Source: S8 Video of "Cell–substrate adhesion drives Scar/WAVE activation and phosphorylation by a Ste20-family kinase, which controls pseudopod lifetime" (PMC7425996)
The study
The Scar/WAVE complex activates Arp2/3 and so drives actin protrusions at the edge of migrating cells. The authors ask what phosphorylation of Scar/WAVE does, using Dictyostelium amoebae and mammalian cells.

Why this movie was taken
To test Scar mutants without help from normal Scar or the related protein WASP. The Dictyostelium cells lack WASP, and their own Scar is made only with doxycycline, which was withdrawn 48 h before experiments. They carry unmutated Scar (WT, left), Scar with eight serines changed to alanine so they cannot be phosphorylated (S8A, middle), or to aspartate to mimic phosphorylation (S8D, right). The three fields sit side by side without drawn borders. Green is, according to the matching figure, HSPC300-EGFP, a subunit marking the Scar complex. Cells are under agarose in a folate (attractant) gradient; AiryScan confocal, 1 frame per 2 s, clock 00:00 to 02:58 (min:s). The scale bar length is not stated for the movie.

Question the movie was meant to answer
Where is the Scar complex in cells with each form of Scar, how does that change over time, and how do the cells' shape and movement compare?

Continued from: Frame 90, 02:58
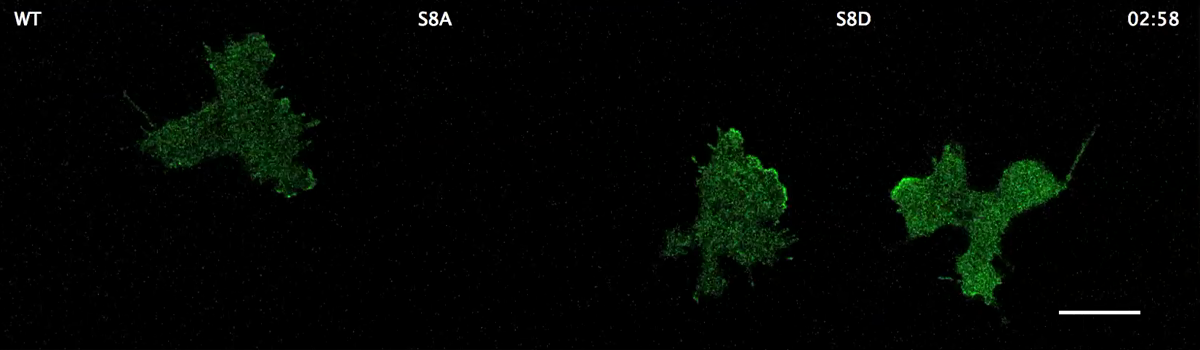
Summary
Dictyostelium amoebae crawl when active Rac recruits the Scar complex to the membrane, where it activates Arp2/3 and branched actin pushes out a pseudopod. HSPC300-EGFP shows where the complex sits, not its activity. All three cells recruited it at 00:00 and repeatedly afterwards.

The WT cell mostly formed patches lasting seconds, splitting and changing fronts, but one advancing lobe kept a rim from about 00:56 to 01:32, with a dip around 01:10–01:12. It abandoned that lobe around 01:34–01:50 and built flank fronts.

The S8A cell kept a broad band from 00:00 to about 00:50, lost most of it by 00:54, then ran competing fronts (00:58–01:40). From about 01:54 it replaced its front, nearly lost it at 02:20, and rebuilt a fan by 02:32 that had lost its lower part by 02:52. Its overall brightness changed at several of these moments, probably through focus, so the exact extent of each loss is uncertain.

The S8D cell made mostly brief patches, apart from a broader band around 00:58 that had largely gone by 01:04. It kept reshaping its arms and ended with a fresh arc at 02:58.

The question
The movie answers partly. All three forms put the complex at protruding edges, so neither mutation abolishes recruitment (00:00, 02:58). The S8A cell shows the broadest, longest-lived bands (00:00–00:46, 02:32–02:46), the WT cell mostly shorter, shifting patches (01:40–01:52), and the S8D cell small, intermittent ones (01:04–01:30, 02:32–02:54). Of edge labelled at least 1.9 times above the interior, about 72% in S8A, 45% in WT and 17% in S8D still had label nearby 10 s later. S8A also leads with a fixed brightness cut-off, but the order of WT and S8D then reverses, so only the S8A difference is robust here. This fits phosphorylation limiting patch lifetime, in line with other work placing it after activation, as a modulator (PMC7781634), but S8A patches still end and one WT rim lasted over 30 s. The S8A cell more often had a fan-shaped front; WT and S8D were usually multi-lobed, although every cell changed shape. Speed cannot be ranked: fields seem to have been moved, and there is one cell per genotype, with possible expression differences. In a companion movie, the cell lacking Scar and WASP hardly moved while all three rescued cells did, so each form of Scar supports migration.

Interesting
1. The S8A front is lost piecemeal and rebuilt from separate patches (02:20–02:32, 02:58). Persistence may reflect frequent renewal as well as slower loss. Moderately sure. Photobleach the edge and track individual patches alongside an active-Rac reporter in many cells, at a fixed focal plane.

2. S8D lobes broaden with little visible Scar at the edge (00:36, 01:08). They grow steadily over several frames, whereas blebs expand abruptly (PMC7007555), so undetected recruitment seems likelier than single blebs; unsure. Image F-actin and a membrane marker at several frames per second, then inhibit Arp2/3 or myosin II. A bleb should expand before cortical actin re-forms.

3. Edges often turn spiky after losing Scar (S8A at 00:54 and 02:20, WT at 01:46–01:52), and at least one S8D spike seemed to project beyond the former arm (01:52). Some are probably retraction fibres, others perhaps filopodia: cells lacking both Scar and WASP replace pseudopods with filopods induced by the formin dDia2 (PMC5800805), so local loss of Scar might do the same on a small scale. Fairly sure of the association, unsure of the mechanism. Image VASP, dDia2 and an adhesion marker, and repeat in dDia2-null cells.

